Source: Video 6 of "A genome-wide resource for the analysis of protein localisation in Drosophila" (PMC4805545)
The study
The authors build a library of Drosophila genes tagged with GFP in large genomic clones that carry most of each gene's own regulatory DNA, make fly lines carrying a tagged gene as an extra copy, and look at where the tagged proteins are found in ovaries, embryos, pupae and adults.

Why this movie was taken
It is one of the tests of long-term live imaging in the pupal thorax, in the region where the indirect flight muscles develop. The line expresses βTub60D-GFP, a tagged β-tubulin (a microtubule subunit) that earlier reports described in myoblasts (muscle precursor cells) and developing muscle. Single greyscale panel: brighter means more βTub60D-GFP. The pupa is intact apart from a small window cut in the pupal case, and is about 14 h after puparium formation at the start. Two-photon microscope, each frame a projection of a z-stack, one stack every 20 min for 25 h, at 27 °C. The clock shows hh:mm from the start of filming. No scale bar in the frames shown.

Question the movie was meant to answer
Can this tagged protein be followed live for many hours in the pupal thorax, and where is it seen, and how does its signal change, as the flight muscles develop?

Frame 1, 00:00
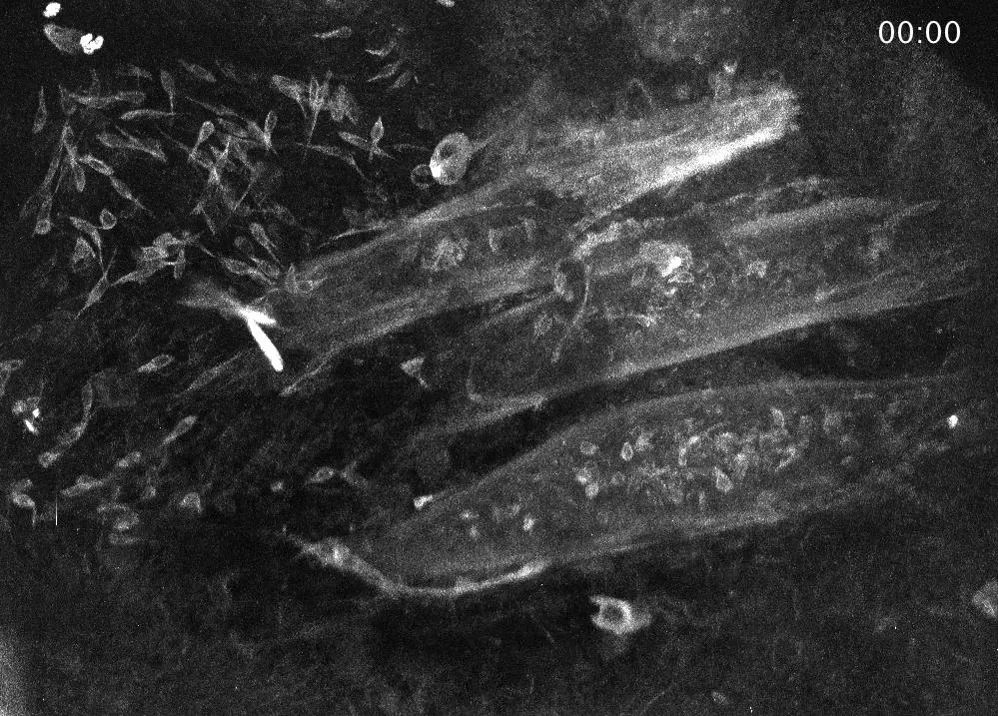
The indirect flight muscles are being built here from two populations, myoblasts and growing myotubes. From other work, the dorsal longitudinal muscles form on three larval muscles per half-thorax that escape breakdown. Myoblasts from the wing disc fuse with these templates, adding nuclei and cytoplasm, while the templates split lengthwise into six fibres, beginning at about this age. The myotubes then attach to tendon cells, compact, and assemble myofibrils. βTub60D is a β-tubulin isoform used in muscle formation, so its GFP tag reports where the protein accumulates and joins microtubules; an extra copy under its own regulatory DNA should approximate the normal pattern.

At the start, both populations already contain the protein. Three large, elongated bodies lie roughly parallel, probably the templates, with diffuse signal inside and stronger, lengthwise fibrous signal along their margins, consistent with microtubules aligned to the muscle axis. A fourth body, shorter, brighter and more steeply angled, overlaps the end of the uppermost template; it is probably a separate muscle, perhaps a dorsoventral one. Beyond one end, scattered spindle-shaped cells with fine processes are probably unfused myoblasts. Small labelled cells also lie on or within the myotubes, perhaps myoblasts about to fuse, though a projection cannot separate these positions, and some could be blood cells. Fusion and splitting cannot be judged from one frame; the following hours should show whether myoblasts disappear as the fibres grow.

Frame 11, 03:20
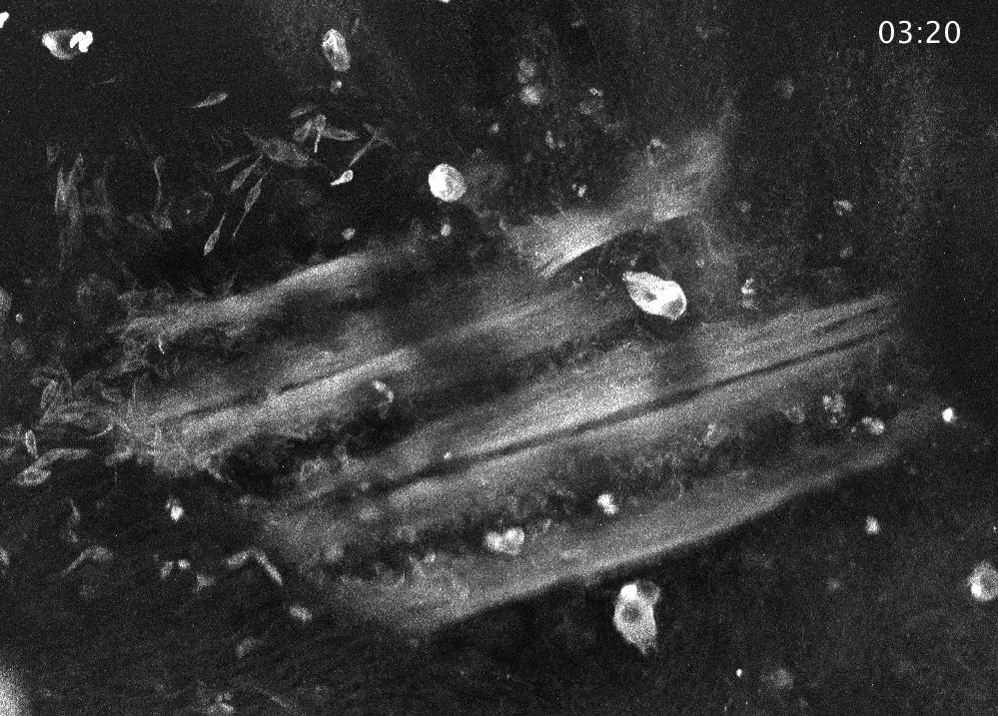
The templates are now splitting lengthwise while myoblasts continue to supply them. In the lowest template, the broad field of small labelled cells condenses by about 02:20 into a row along the midline. By 03:20 a dim trough containing these cells separates two fibrous bands, and similar troughs divide the two templates above. This supports reading the small cells as mostly myoblasts, probably entering the cleft and fusing with the daughter fibres on either side. No individual fusion can be resolved at one stack per 20 min, but a faster single-plane movie of the same line shows myoblasts gathered in the same way between two separating halves. The sharp dark line is different: it is the old gap between neighbouring templates, narrowed as they widened or moved together.

βTub60D is increasingly concentrated in lengthwise streaks, suggesting that microtubules are aligning along the fibres. The myoblast pool thins, especially after 01:40, while spindle-shaped cells crowd the nearby myotube tips. Migration and fusion would explain this, though some cells may have left the imaged depth. The few large, rounded, strongly labelled cells neither join the fibres nor wander; each keeps its place among its neighbours from stack to stack, so they are probably sensory-organ cells of the large bristles in the overlying epidermis. The smaller bright clusters that change place may be blood cells.

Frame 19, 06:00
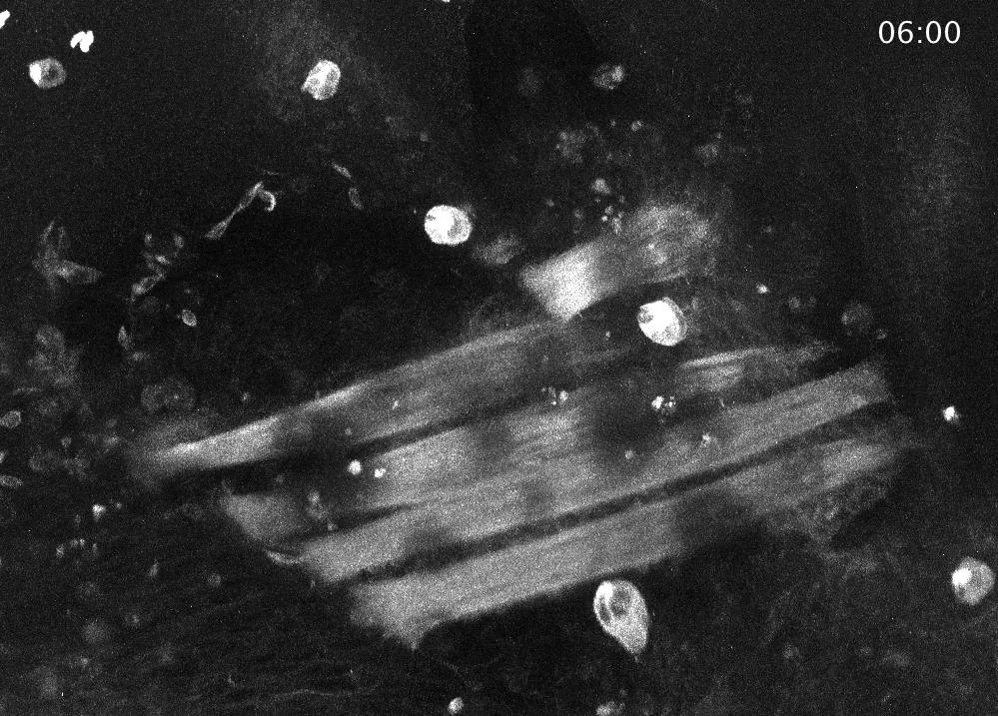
Splitting is nearing completion as the myoblast supply runs down. In the lowest template, the trough of small cells narrows by about 05:00 and is a nearly empty, clean-edged cleft by 06:00, so its two halves now look like separate fibres. The neighbouring template has a similar cleft. Meanwhile the old gap between these templates has become hard to trace, probably because their fibres now abut or overlap in projection.

The spindle-shaped cells crowding the myotube tips largely disappear after 04:20, and those farther out dwindle to a few. Fusion into the daughter fibres is the likely main fate, though migration out of depth remains possible. The uppermost band also fades out by 06:00, perhaps by leaving the imaged volume.

βTub60D fills the fibres in lengthwise streaks, and several ends look blunter, consistent with maturing tips at tendon cells. A fine mesh at one end of the lowest fibre may be tip protrusions or remaining myoblasts. The fibres are not clearly shorter, so compaction is not yet evident.

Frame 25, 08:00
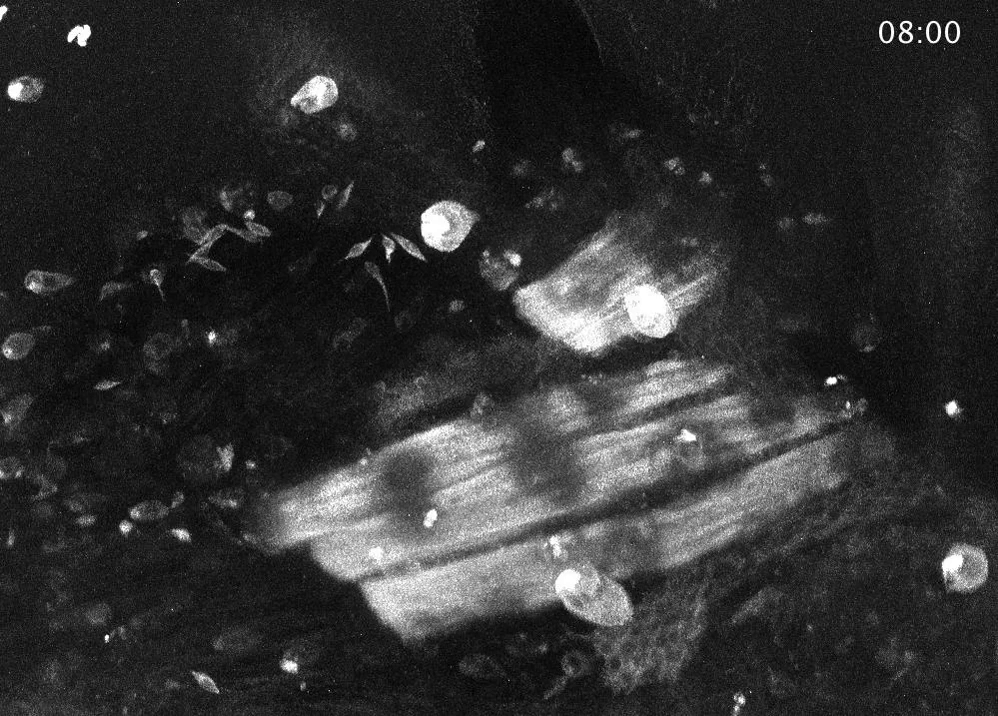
The split myotubes are probably beginning to compact. In the lowest pair, the ends nearest the scattered single cells hardly move, while the opposite ends round up by 07:40 and draw back by 08:00, leaving the lowest fibre about 10% shorter than at 06:00. Attachment to tendon cells with rising tension could explain this; tilting out of the imaged depth could also contribute, as it probably did when the neighbouring upper fibre faded, but the bristle organ beyond these ends barely moves, so tissue drift does not explain it. The cleft persists, so the daughter fibres remain separate. βTub60D streaks look crisper, consistent with lengthwise microtubule bundles; the moving dark patches are probably shadows of overlying material, not gaps in the fibres.

Spindle-shaped cells come back into view as an arc away from the fibres, multiplying from 06:20, so part of the earlier dwindling may have been cells out of the imaged depth. They may be myoblasts or blood cells, and none visibly fuses.

The mesh at the lowest fibre shifts beneath it and resolves into honeycomb outlines, making an epithelium, perhaps tracheal or epidermal, likelier than tip protrusions.

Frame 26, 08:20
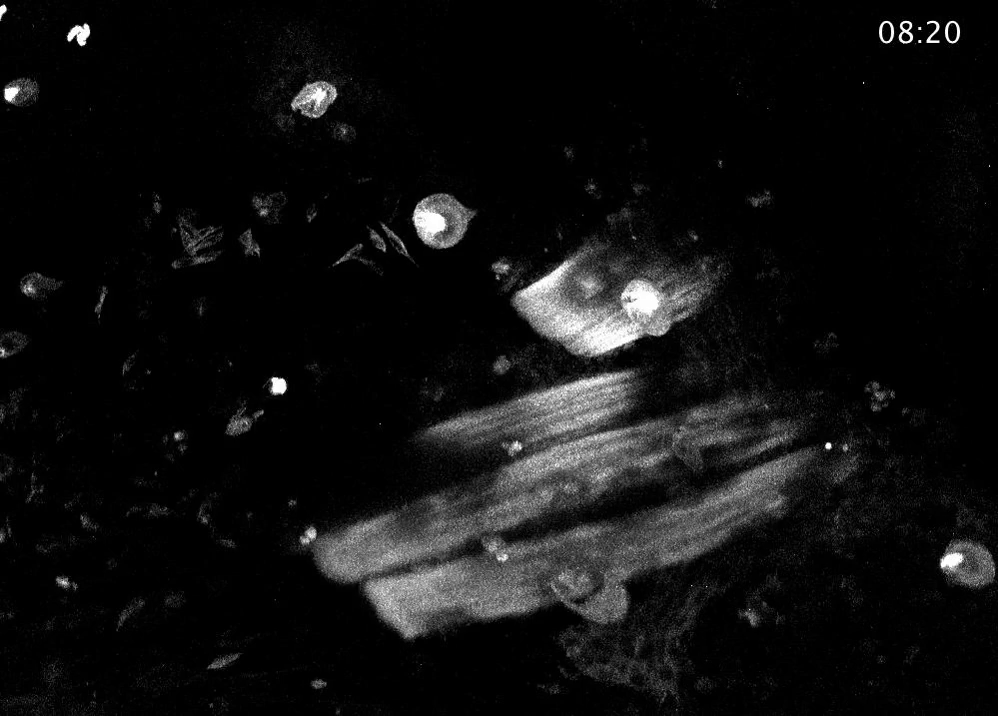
The flight-muscle fibres now stand apart as individual units, but the sudden change is mostly in how the signal is displayed or detected: the whole background drops to black at once, the muscles lose a similar amount of signal, and the strongest cells stay bright, as if the black level had been raised. The dimming therefore does not show loss of βTub60D, and faint cells can vanish without having left. The broad sheet above the lowest fibre resolves into two fibres with a dark space between them, supporting the earlier reading that neighbours from adjacent templates overlapped in projection. The lower cleft looks wider along its middle, but only because its dim edges now fall to black; the two daughter fibres remain separate.

Compaction cannot be judged from this single step. The ends of the lowest two fibres nearest the scattered cells stay in place, whereas the fibre above loses much of its visible length at that end within 20 minutes, more likely by shadowing, lost dim signal or leaving the imaged volume than by contracting. Lengthwise βTub60D streaks persist, consistent with stable microtubule alignment. The brighter spindle-shaped cells remain away from the fibres, with no visible fusion.

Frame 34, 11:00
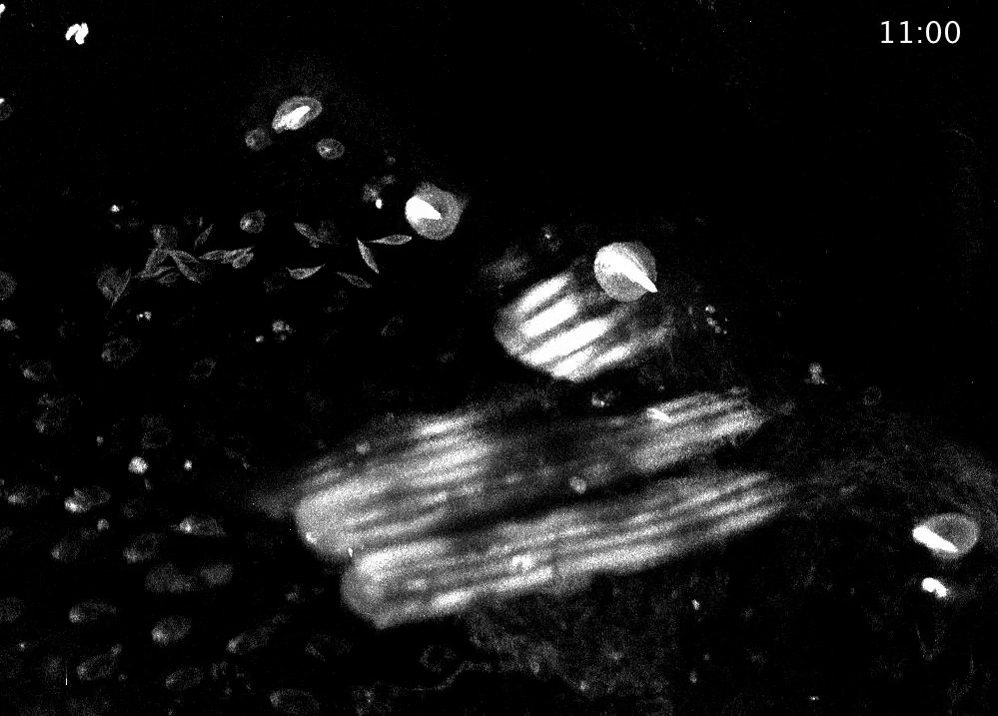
The flight-muscle fibres are reorganising internally while they go on compacting. βTub60D sorts from fine streaks into coarse lengthwise bands, in the short upper fibre (the steeply angled body seen from the start) by 09:20 and in the lowest pair by about 10:00. In that upper fibre the bands have become broad and widely separated by 11:00. Microtubules are probably bundling into lanes while rows of nuclei or forming myofibril bundles occupy the gaps, but neither is labelled.

The fibre truncated at 08:20 regains its length at 08:40, so its loss was optical. The lowest fibre shortens by about a tenth after 08:40: its end near the scattered cells rounds by 10:40 and moves only as far as the neighbouring bristle organs do, while its opposite end draws back several times farther. The fibre above shortens less, by roughly 5%.

The large rounded cells still keep their places, and their bright interior sharpens into a wedge that points outward, so they are probably large bristle organs growing microtubule-rich shafts. The evenly spaced ovals that become clear after 09:20 may be small bristle organs, unlike the spindle-shaped cells, which still show no fusion.

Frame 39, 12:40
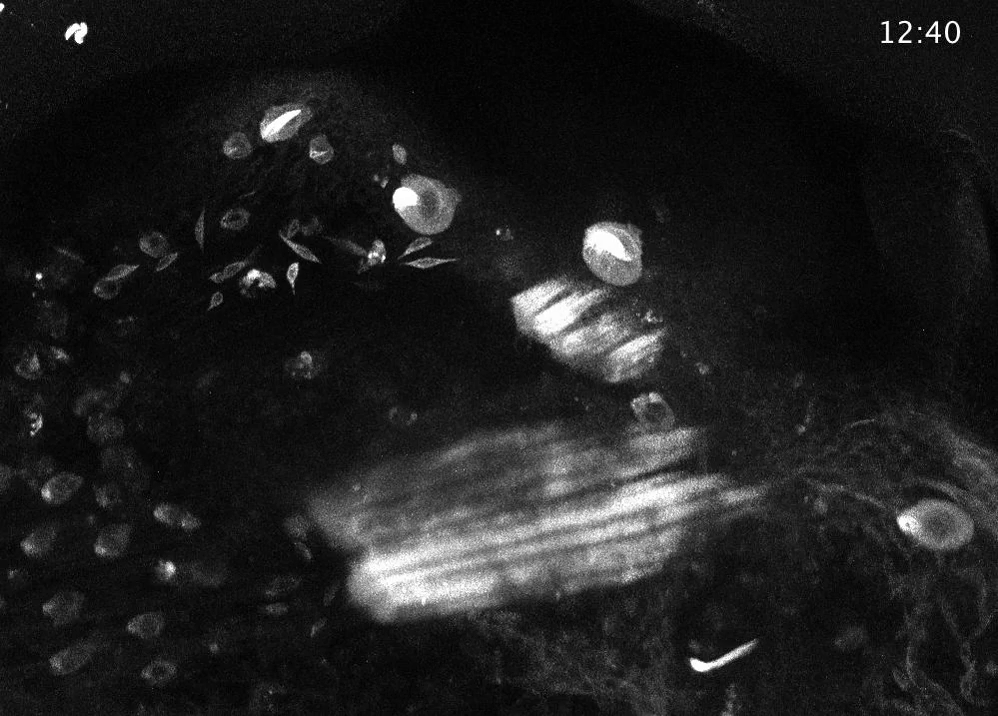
The large bristle organs are now pushing out shafts. Beside the short upper fibre, the βTub60D-rich wedge lengthens into a spike past its cell body by 12:00. The spike's abrupt loss at 12:20, as background rises, is probably a change of depth or detection, not retraction. A bright needle near the lower edge from 11:40 is not a second shaft: it turns and jumps between stacks without any cell body, so it is a loose object or a drifting cell.

The lowest two flight-muscle fibres keep compacting: their ends away from the scattered cells draw back gradually, and the lowest fibre loses more than a tenth of its length. Its opposite end stays put in view, while the bristle organs near both ends shift toward the scattered cells by about a third of the retreat; measured against those organs, both ends are drawing in, the far end more. This fits tension between attached ends, though tilt may contribute. Fine strands beyond the retreating tips could be tendon-cell processes, nerves or tracheae.

Lengthwise βTub60D bands persist, but the short fibre's dark lanes narrow to slits by 12:00, so its wide spacing at 11:00 partly reflected the optical plane, not steady coarsening. The spindle-shaped cells keep rearranging, so they are motile, but none visibly fuses.

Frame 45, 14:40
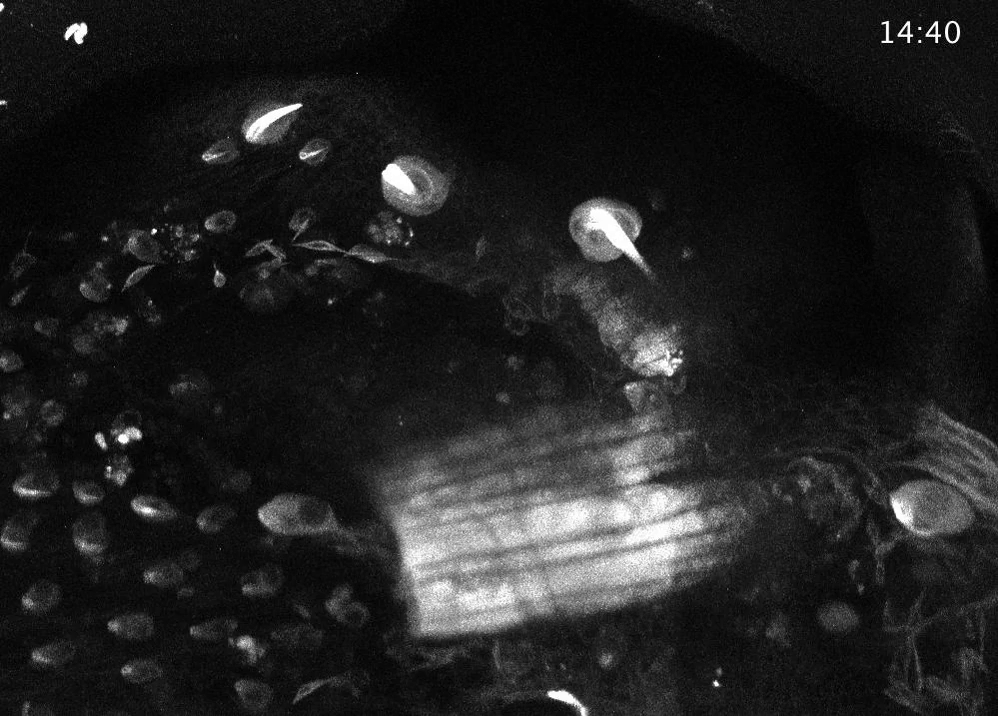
The flight-muscle fibres are now clearly compacting, drawing in the end that had been stationary. The ends nearest the bristle field retreat steadily from about 13:00, while the bristle organs shift slightly the other way, so whole-tissue drift cannot explain it. The opposite ends roughly hold, and by 14:40 the staggered retreating ends line up along one straight edge. This would fit fibres shortening against tendon attachments, with tendon extensions bridging the growing gap, but tendon cells are not labelled. The large cell appearing there from 13:00 is probably another bristle organ; its tail could be a nerve or tendon process.

βTub60D forms closely spaced, lengthwise bands, also in the dimmer fibre, consistent with parallel microtubule lanes around nuclei or myofibril bundles. The short upper fibre narrows and fades after 13:40, probably by leaving the imaged depth.

Large bristle shafts lengthen, and one spike reappears by 14:20, supporting the depth explanation for its loss. Many small organs gain bright caps or streaks, probably starting their own shafts later.

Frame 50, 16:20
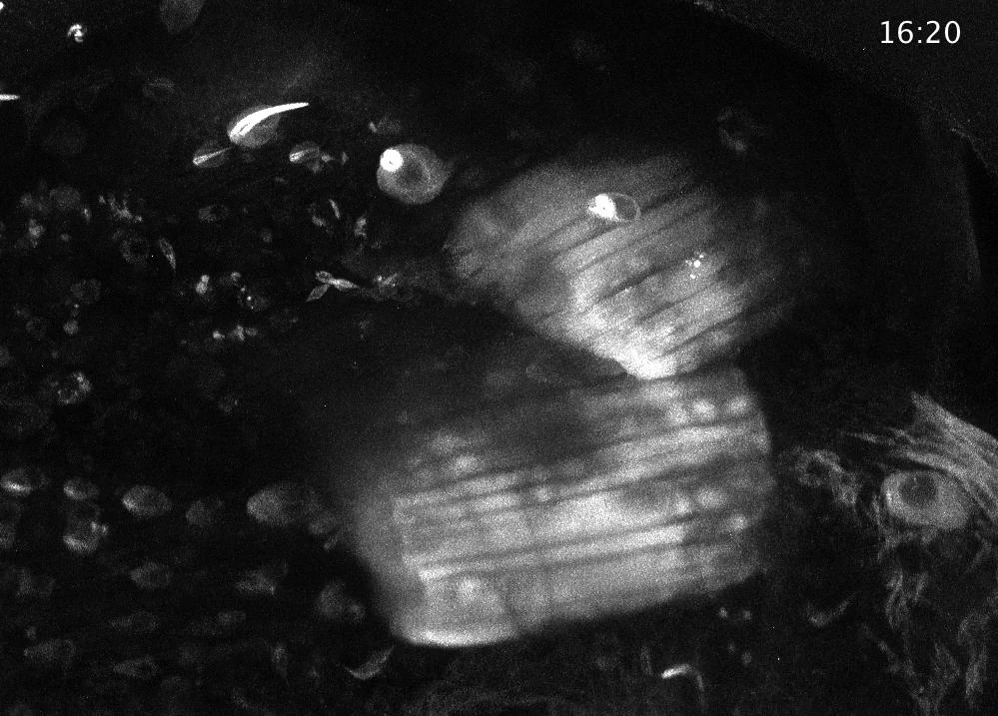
The flight-muscle fibres have nearly stopped compacting. From 14:40 to 16:00 the ends nearest the bristle field barely move and the opposite ends change little, so the fibres may be close to their shortest length. At about this age, other work finds fibres compacted to about half their earlier length and assembling immature myofibrils (PMC6005683), but these are unlabelled here.

The abrupt change at 16:20 is mainly a deeper optical view, since bristle shafts shrink to cross-sections just as muscle comes into view. The upper muscle had dwindled to a ragged strip by 16:00, and now shows as a broad body with many parallel bands, so the short fibre seen until now was only its superficial part. The lower group, too, has blunter, wider ends than it appeared to.

βTub60D remains strong throughout this muscle, in bands separated by thin dark lanes. Rounder bright spots near the fibre ends could be microtubules around nuclei or residual cells. The large bristle organ beyond the fibres had also extended a shaft by 16:00.

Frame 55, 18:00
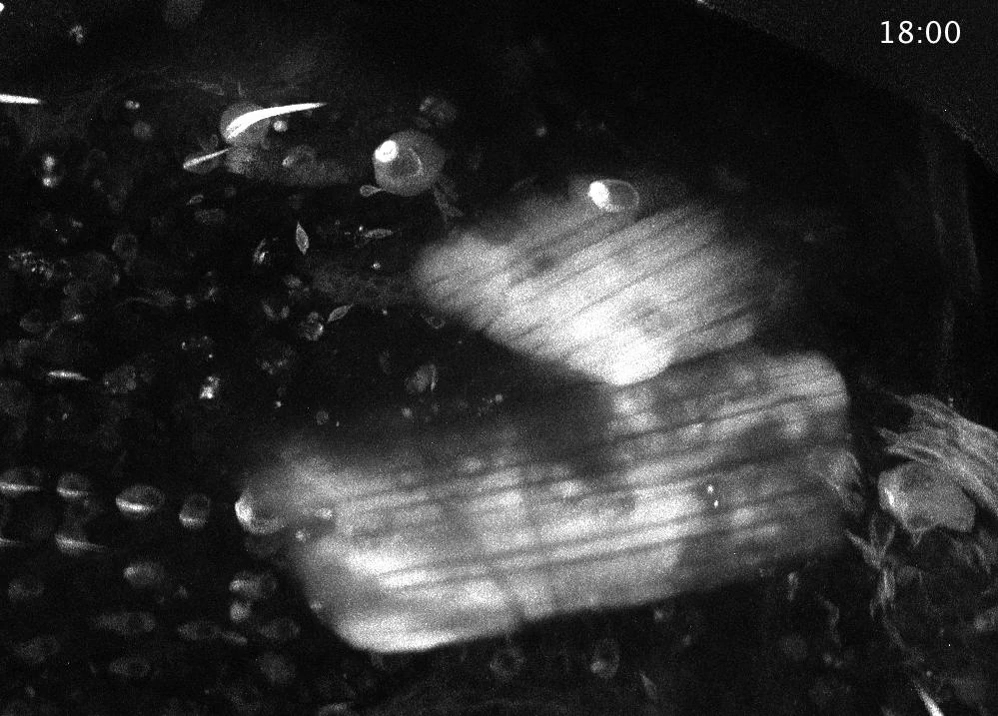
The flight-muscle fibres have reversed course and are lengthening again, which supports the reading that they were near their shortest. In the lower group, the end facing the bristle field advances steadily from 16:40 until it reaches the nearest bristle organ, while the opposite end extends mainly after 17:20. Visible length grows by roughly a third. Opposite movement of the two ends rules out simple drift, though a changing optical plane may exaggerate the gain; the upper muscle lengthens less clearly.

In other work, flight muscles regrow after compaction as their tendon extensions shorten and immature myofibrils elongate, so this is probably the start of that phase. Lengthwise βTub60D lanes persist throughout, suggesting microtubules lengthen or are added as the fibres grow. The few crosswise dark lines are probably shadows of overlying structures, too sparse to be sarcomeres.

Small bristle organs in the nearby row now carry bright, lengthening streaks, fitting later shaft growth, and existing large shafts extend slightly.

